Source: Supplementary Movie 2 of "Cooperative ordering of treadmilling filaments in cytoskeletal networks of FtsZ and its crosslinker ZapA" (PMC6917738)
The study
The authors rebuild part of the bacterial cell division machinery outside cells, from purified proteins on a flat supported lipid bilayer, and test how the FtsZ-binding protein ZapA affects FtsZ filaments. FtsA anchors FtsZ to the membrane.

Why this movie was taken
It shows the image-analysis method on the condition without ZapA. FtsZ (1.5 µM, 30% fluorescently labelled) and FtsA (0.5 µM), with ATP and GTP, are filmed by TIRF microscopy, which shows only fluorescence close to the membrane. Left panel: raw FtsZ fluorescence (gray). Right panel: differential signal, made by low-pass filtering and then subtracting consecutive frames; green marks where intensity rose (assigned to growing ends of filament bundles), magenta where it fell (assigned to shrinking ends), and unchanged areas are removed. Middle panel: the two overlaid. The printed clock runs from 0.00 to 2.97 min over 100 frames, about 1.8 s apart. Scale bar 10 µm.

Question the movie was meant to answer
Where in the FtsZ pattern is fluorescence gained and lost, and how do these signals behave over time?

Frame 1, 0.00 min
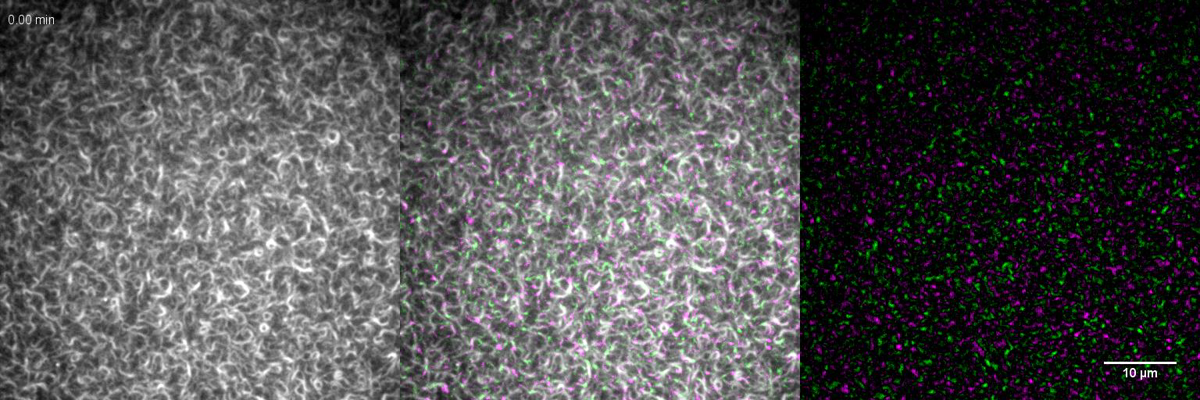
FtsZ, the bacterial tubulin homologue, has already assembled into a dense network of curved filament bundles on the membrane. FtsA links them to the lipid: it binds FtsZ's C-terminal tail and inserts its own amphipathic helix into the bilayer. From other work, GTP-bound FtsZ adds mainly at one filament end, while hydrolysis favours loss of GDP-bound subunits at the other. A filament therefore treadmills, its ends advancing while each subunit stays put until it leaves. ATP supports FtsA's membrane binding and self-interaction. ZapA, which crosslinks FtsZ filaments, is absent, so this is the baseline for asking what it changes.

The bundles are short, bent and interwoven, and some close into rings about 1 µm across; brighter stretches probably hold more filaments side by side. This curvature probably reflects the intrinsic bend and twist of FtsZ filaments held on a flat surface by FtsA. The differential signal shows small patches of FtsZ gain and loss intermingled across the network, so assembly and disassembly are occurring together rather than one dominating. Sparser patches where the raw image is dim may partly reflect weaker illumination. The pattern fits treadmilling near steady state, but directional movement needs later frames.

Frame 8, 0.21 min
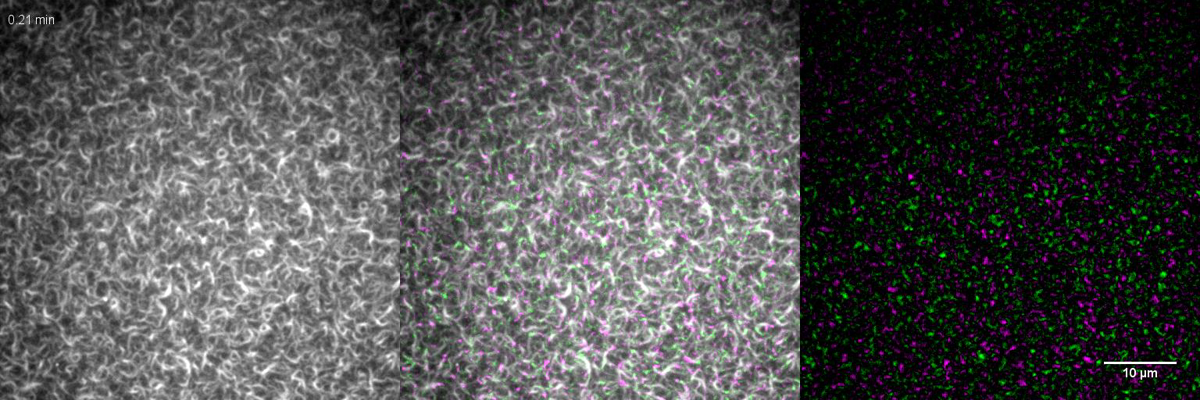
FtsZ is rebuilding the network locally while keeping its overall pattern: over about 12 s, coverage and bundle density stay similar, but individual bundles change course. A loop a few micrometres across loses its outline and at least one small bright ring is gone, while a few compact rings keep their place and size. A lasting ring need not be static: in similar reconstitutions FtsZ subunits stay bound for only about 10 s, so treadmilling filaments could circulate in it while subunits are replaced.

Sites of FtsZ gain and loss remain intermingled, and neither takes over. Some patches stay near the same spot for several seconds, others fade as new ones appear; temporal filtering may prolong them. This supports balanced turnover, probably driven by GTP hydrolysis. Treadmilling at the tens of nanometres per second reported elsewhere would advance an end only about half a micrometre here, and I cannot follow individual ends in this crowded network, so direction remains unproven; bundle bending or sideways shifts could also produce paired gain and loss.

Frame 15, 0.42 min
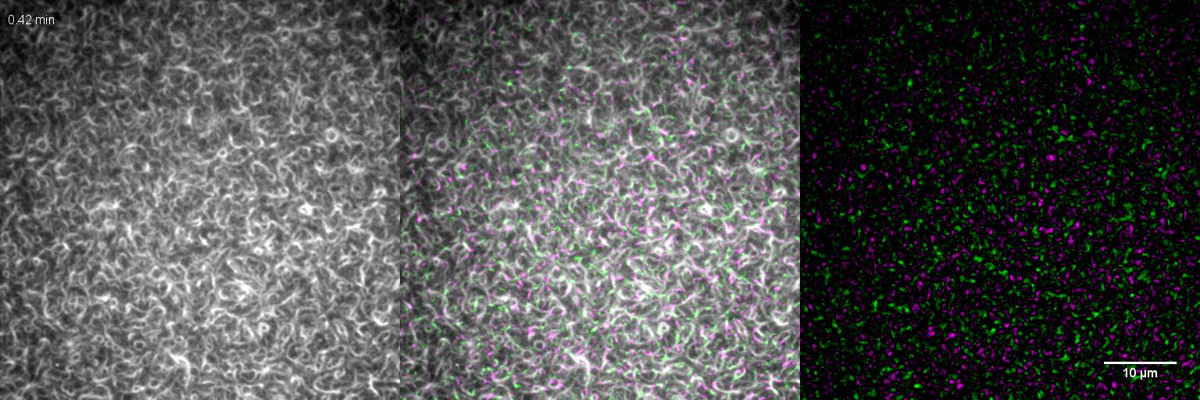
FtsZ keeps turning over in place, and one bundle now shows where it loses material. A thick bundle with a short tail loses FtsZ at the tail for several seconds, until the tail is gone and only a compact, ring-like bright spot remains. Sustained loss at one end is what disassembly from a treadmilling bundle's trailing end would produce, though the tail could also have curled into the spot. Nearby, several bundles now form a brighter, roughly parallel cluster, perhaps through new assembly or lateral association. Without ZapA, that association must rest on weak FtsZ contacts, crowding and shared FtsA anchoring.

A ring about 2 µm across has kept its place through both intervals, longer than the roughly 10 s a subunit stays bound in similar assays. Brighter and dimmer stretches travel round it in one sense, counter-clockwise as displayed, at very roughly 0.1 µm per second. The ring therefore looks like a closed track of polar filaments whose growing ends run the same way, each subunit staying put until it leaves. Rotating rings of one handedness are known from FtsZ on FtsA at this concentration, there clockwise (PMC10709145); the opposite sense here may only mean a mirrored image. Elsewhere gain and loss remain intermingled, supporting near-steady-state turnover.

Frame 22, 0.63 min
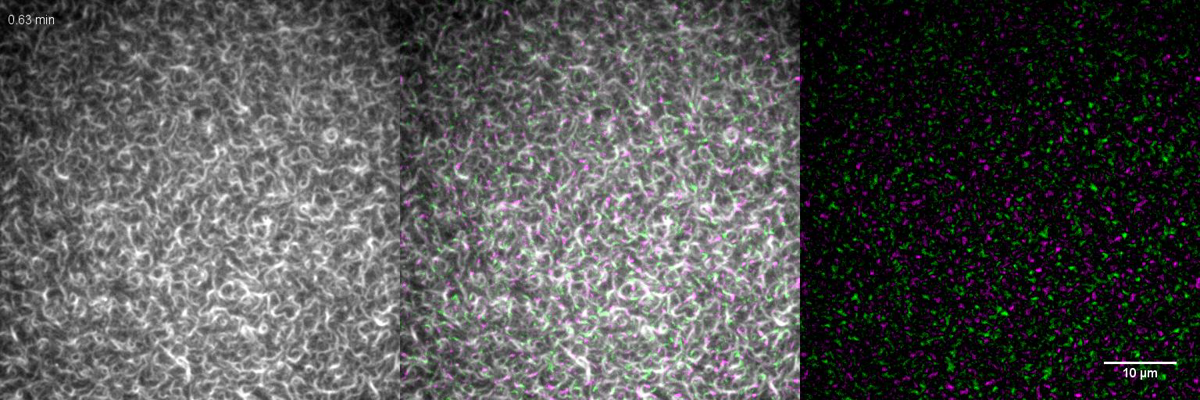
FtsZ keeps exchanging between bundles and solution, and two bright structures from the last interval prove short-lived. The compact spot left when the tailed bundle lost its tail persists for a few more seconds, then fades into the network. FtsZ loss therefore did not stop at the tail, which favours continued disassembly, though unwinding or dispersal could also dim it. Lower down, the brightened bundle cluster resolves into an open loop roughly 3–4 µm across. Growing bundles probably curved around and met there, but sideways rearrangement is possible. Without ZapA crosslinks, bundles may associate and separate readily, but only the comparison condition can test that.

The 2 µm ring stays put through a third interval, now 38 s in all, so some closed arrangements far outlast their neighbours, and its uneven brightness keeps circulating in the same sense. Individual gain and loss patches often last a few frames, yet the pattern is largely replaced across the interval while both signals remain widespread, consistent with balanced turnover. Away from the ring, I cannot yet assign a direction to individual bundles.

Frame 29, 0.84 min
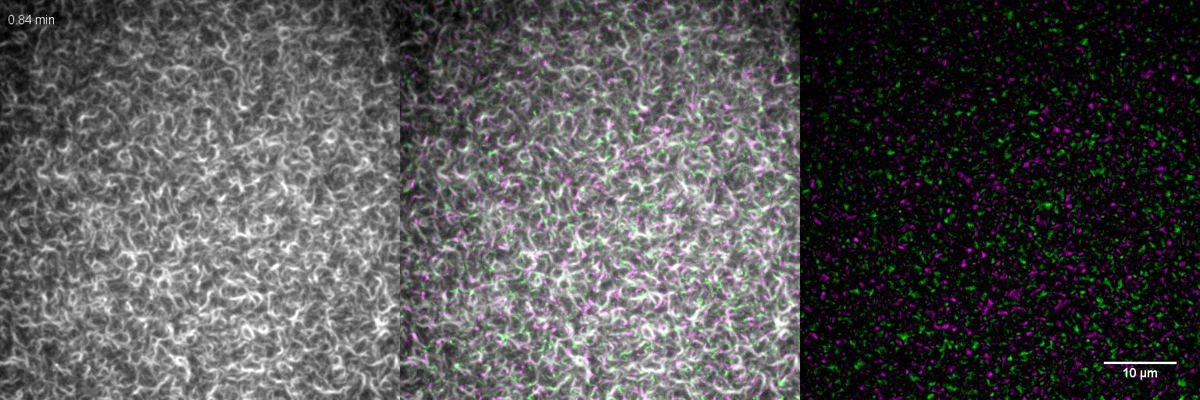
FtsZ turnover leaves the most durable structure followed so far intact. The 2 µm ring keeps its place, its size and its contrast with the surrounding network through 0.84 min, about 50 s in all, although its brightest stretch now lies on another side. That is several times the roughly 7 s that FtsZ subunits stay in filaments in a similar assay (PMC10709145), so its material has probably been exchanged repeatedly while the shape endured. Its brighter and dimmer stretches still circulate in the same sense. A ring can therefore last as long as new FtsZ replaces what GTP hydrolysis releases, with treadmilling filaments following one another round a closed path.

The 3–4 µm loop is less stable: it flattens and its sides become roughly parallel strands. Some of its FtsZ may join neighbouring bundles rather than leave the membrane. Closed arrangements thus differ widely in lifetime within a network whose overall density hardly changes.

FtsZ gain and loss stay dispersed and intermingled, with local sites replaced over several seconds. This still supports balanced assembly and disassembly, but the dense network does not let me assign a direction to individual bundles outside the ring.

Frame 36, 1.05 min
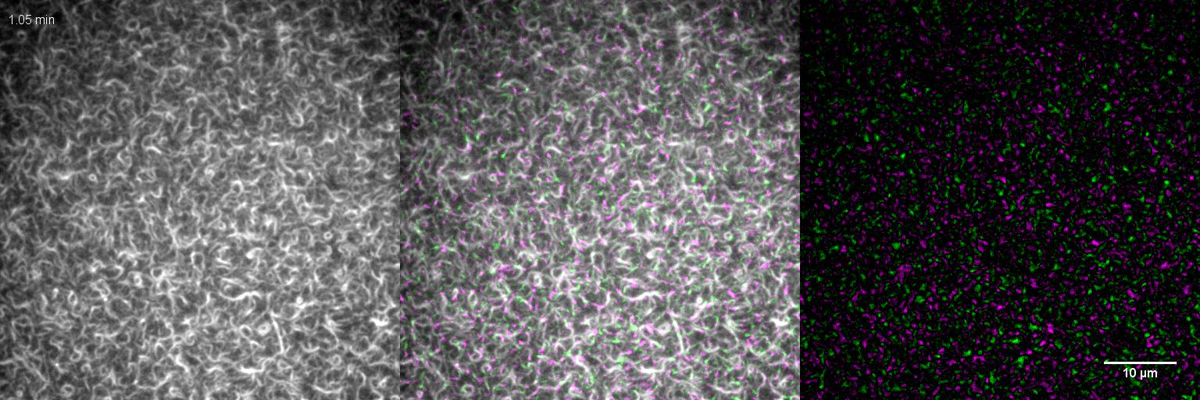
FtsZ bundles can align over long distances faster than filament growth alone should allow. Among the curved bundles in the lower part of the field, wavy pieces already lying along one line at 0.84 min straighten into an almost straight bundle about 5 µm long by about 0.96 min. A fainter strand beside it merges or fades by 1.02 min, while the bundle strengthens. Treadmilling at the tens of nanometres per second reported elsewhere would extend one end by well under a micrometre in that time. Filaments already on the membrane therefore probably aligned and joined side by side, with FtsZ added along the length. Its straightness shows that curvature is not fixed, and that some alignment can occur without ZapA.

A compact ring sits beside it and another small ring becomes distinct farther up, while a bright bundle nearby dims. The 2 µm ring still holds, now for about a minute. FtsZ gain and loss remain intermingled, but losses become more prominent from about 1.00 min. Total fluorescence falls only about 1% from its 0.93 min level by then, so this may be a small net loss or an illumination or focus change. There is no common direction of travel across the field.

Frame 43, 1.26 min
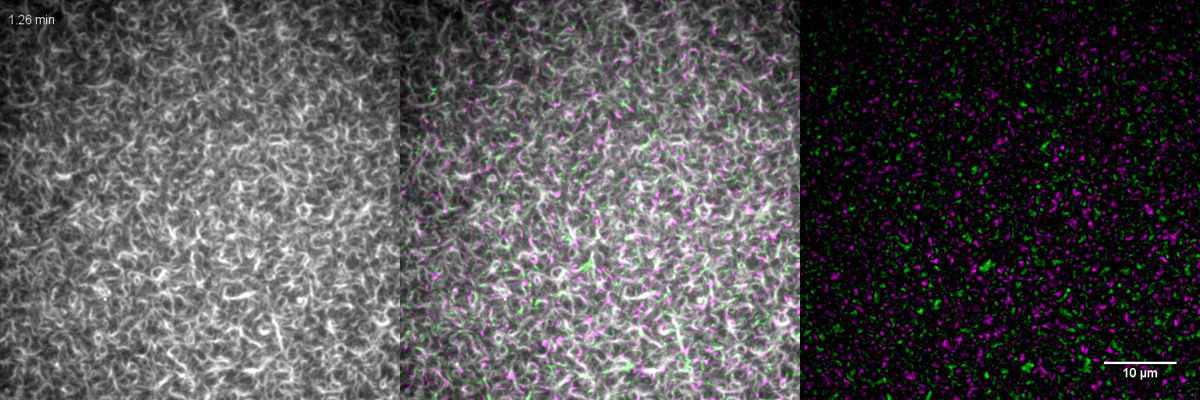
FtsZ keeps turning over while its straight bundle holds its line. The roughly 5 µm bundle keeps its place, orientation and brightness relative to the network throughout these 12 s. That is longer than the roughly 10 s a subunit stays bound in similar assays, so the bundle has probably been maintained by replacement. Even without ZapA, then, alignment can last for many seconds. A neighbouring curved bundle also stays near its site. The 2 µm ring, in contrast, starts to open: from about 1.17 min its outline gapes on one side and it stands out less, after about 70 s in place. Its renewal has probably fallen behind loss, though the filaments could also be slipping apart.

Farther up, FtsZ accumulates around a short strand: an elongated gain site 2–3 µm long appears by 1.20 min and becomes broader by 1.26 min. Gain along such a length fits several filaments joining or shifting sideways better than one growing tip, so not every gain signal need mark a growing end.

Elsewhere, gain and loss sites are replaced within seconds and stay intermingled. Losses are somewhat more prominent at the start and again by 1.26 min, with a brief balance between, as fluctuation around steady state would give.

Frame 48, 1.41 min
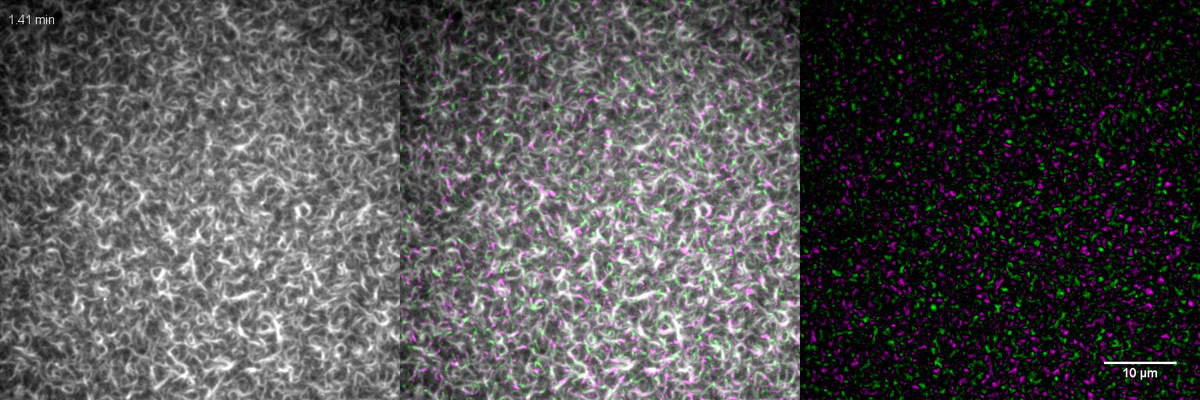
FtsZ loss now outweighs gain across the network for most of the interval, while one site of gain shows its outcome. The broad gain site around the short strand thins and lengthens, then largely fades by about 1.38 min, yet the strand stays bright and fans out. The added FtsZ therefore remained on the membrane, and local loss probably caught up with addition. The differential signal reports net change, so a bundle exchanging subunits in balance can be nearly silent.

The straight bundle looks shorter by 1.41 min, its lower part merging into the network, so its alignment was temporary. Loss from that end or separation of its filaments would both fit. The 2 µm ring that opened in the last interval also loses its outline. A neighbouring bright curved bundle persists, and a compact ring higher up becomes clearer.

Loss patches cover up to about half as much area again as gain patches around 1.29–1.35 min, and total fluorescence falls by about 3%, almost equally in every part of the field. A uniform drop fits an illumination or focus change at least as well as real net disassembly, and the network does not visibly thin. Gain and loss remain intermingled.

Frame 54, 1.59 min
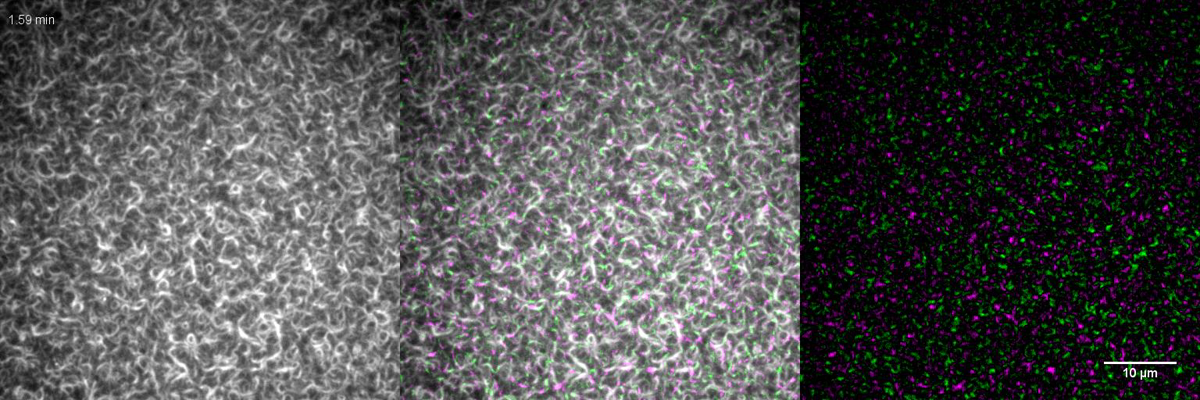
FtsZ bends the straight bundle that survived the earlier intervals rather than clearing it. It loses its straight outline within seconds, and by 1.59 min curved bundles at the same site wrap part of the way around the compact ring beside it, forming a larger, concentric loop. Its brightness hardly falls, so rearrangement probably matters more here than net loss. The return to curvature fits filaments whose preferred shape is bent and whose alignment, without ZapA, is only weakly held; the neighbouring ring may also guide them as their ends grow. The thick bundle beside it dims.

A ring of about 2 µm near mid-field stays visible for the first several seconds, then fades. A small ring higher up becomes distinct by about 1.53 min, its dark centre deepening as a looser loop at the same place tightens. Farther up, a short bright strand keeps its place and looks slightly longer, so local lifetimes still differ widely.

FtsZ gains replace losses as the more prominent signal around 1.44–1.53 min, before the two look even again. Total fluorescence rises only about 2%, so this may be a small net addition, or a slight illumination or focus change. Turnover still looks near steady state.

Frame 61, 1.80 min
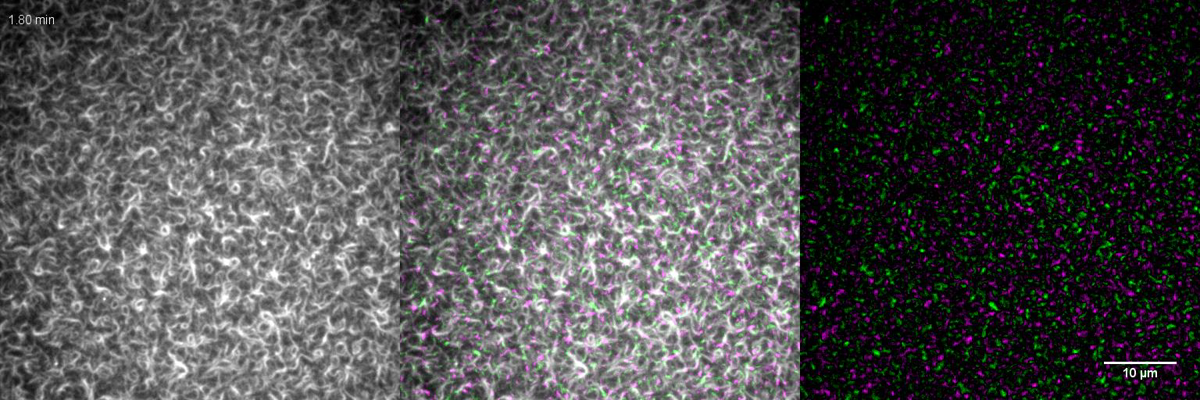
FtsZ gathers into a swirl-like loop while smaller rings nearby keep their place. By about 1.74 min, nested curved bundles outline a loop roughly 3 µm across near mid-field, still visible at 1.80 min. Bundles with a shared bend probably curved around one another there as their ends grew, though sideways rearrangement could also produce it. Just beside it, the small ring first distinct at about 1.53 min persists, now for about 16 s, longer than the roughly 10 s subunit lifetime reported in similar assays. Replacement has therefore probably matched loss in that ring. The short bright strand above, which had outlasted its neighbours, loses its clear outline.

One FtsZ gain site, elongated over 2–3 µm, lasts about 5 s and then breaks up. As before, such a length fits recruitment or sideways joining better than one growing tip. Elsewhere, gain and loss stay intermingled at similar bundle density, so the slight excess of gain seen earlier did not build into net growth. No common direction is resolvable.

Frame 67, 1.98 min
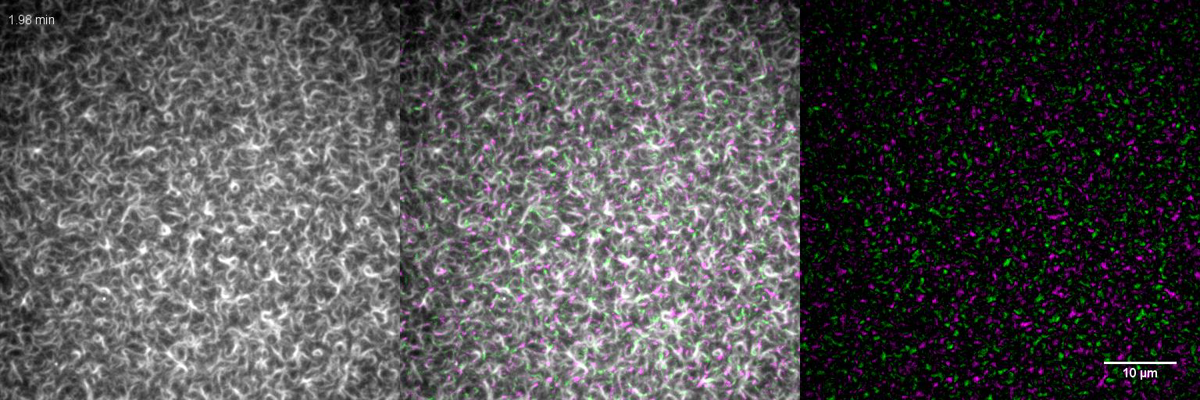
FtsZ winds the swirl-like loop into a tighter coil while a small ring beside it endures. The 3 µm loop's outer turns are lost by 1.98 min, but its inner turn narrows into a ring of roughly 1.5 µm at the same centre. Curved filaments that keep growing along one another could spiral inward like this, with loss or separation removing the outer turns. The adjacent ring, first distinct at 1.53 min, has now kept its place for about 27 s, more than twice the subunit lifetime reported in similar assays, so it has probably been renewed by treadmilling. A compact ring closer to the FtsZ-dense lower area also stays put, and another small one becomes distinct above from about 1.89 min. Small rings may last longer because they sit near FtsZ's preferred curvature, though the earlier opening of the 2 µm ring shows that closure gives no lasting protection.

A compact FtsZ loss site lower in the network lasts about 4–5 s, then gives way. Gain and loss remain intermingled at similar bundle density, and still show no common direction of travel across the field.

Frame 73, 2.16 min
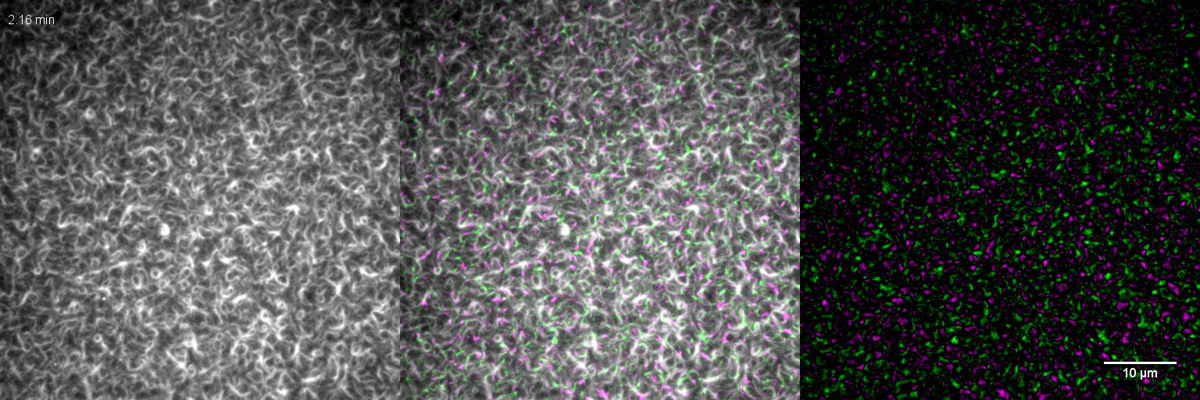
FtsZ packs one small ring into a dense spot. In the lower half of the network, a bright ring just over 1 µm across stays in place while its dark centre fills, and from about 2.10 min it is one of the brightest structures in the field. Filaments probably curled or slid inward while more FtsZ joined, though an aggregate landing from solution could look similar. The small ring nearer mid-field, first distinct at 1.53 min, becomes uneven around its rim but keeps a dark centre through 2.16 min, so it has lasted about 38 s. Small rings can therefore fill in or stay open under the same conditions.

Below the dense spot, several micrometres of FtsZ bundle lie almost straight, clearest from about 2.04 min, and can still be traced, more faintly, at 2.16 min. This repeats the earlier alignment without ZapA, again too long for growth from one end alone.

FtsZ loss sites look slightly more prominent than gains at first, then gains become more prominent from about 2.10 min. Bundle density hardly changes, so this suggests fluctuation around steady state, or a small focus or illumination drift, rather than net growth.

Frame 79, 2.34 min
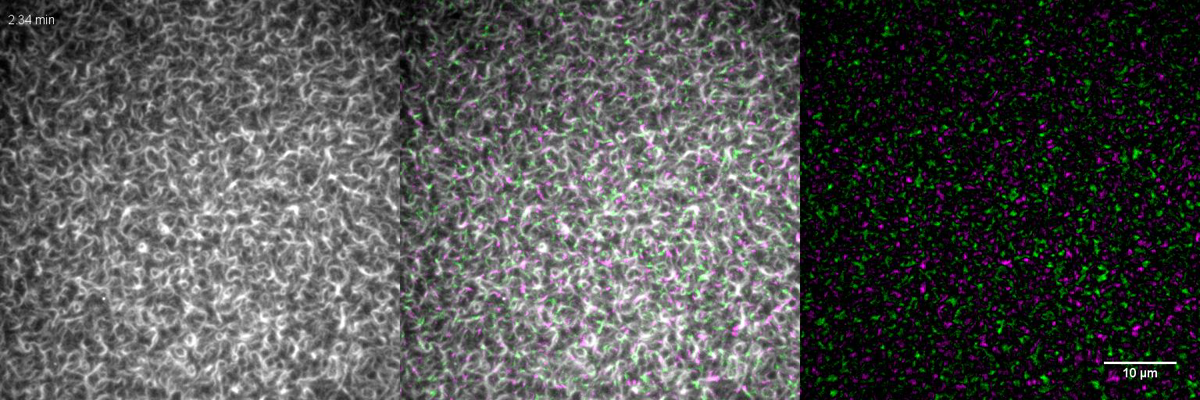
FtsZ now begins to thin the dense spot it had just packed. The spot stays bright for several seconds, then becomes smaller and somewhat dimmer by 2.34 min, while remaining one of the brighter structures at its site. Such gradual loss fits filaments that still exchange subunits better than the inert aggregate I considered earlier, though partial detachment remains possible. About 4 µm away, FtsZ in a compact ring becomes brighter and more sharply outlined. Material need not have passed between them, since both draw on the same pool in solution. The small ring nearer mid-field distorts into a short bright bundle from about 2.25 min, ending about 45 s in place. The straight bundle below the dense spot also loses its outline, so its alignment was again temporary, while small rings farther up keep their places.

Two or three FtsZ loss sites stay almost still for about 4–5 s, probably marking continued net disassembly at fixed spots, although temporal filtering may prolong them. Gains stay more prominent than losses throughout, and total fluorescence rises by about 2%. That suggests slight net addition or a focus or illumination change rather than a shift away from near-steady-state turnover.

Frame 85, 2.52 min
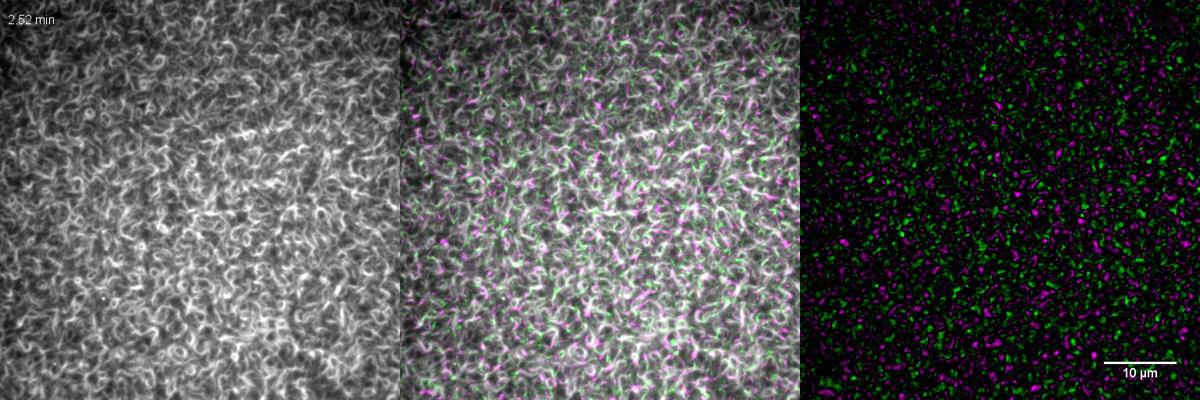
FtsZ lowers the brightness of the compact ring it had just reinforced without dismantling it: the ring is brightest until about 2.43 min, then dims modestly, and at 2.52 min it keeps its place and its dark centre. The dense spot about 4 µm away also dims and shows a ring-like outline with a short strand attached, so the packed state was reversible there. In both, loss probably exceeded addition for several seconds without ending the structure, as expected if subunit exchange sets the amount of FtsZ while the ring's path persists.

In the upper half, short FtsZ bundles line up from about 2.40 min into a broken, nearly straight row roughly 10 µm long, still present at 2.52 min. Its gaps and length argue against one growing filament; neighbouring bundles probably aligned side by side or end to end, again without ZapA. A small ring farther up keeps its place.

Some FtsZ loss sites stay almost still for about 4 s while others are replaced. Gains remain more prominent than losses, though less so by 2.52 min. The two stay intermingled at similar bundle density, consistent with near-steady-state turnover.

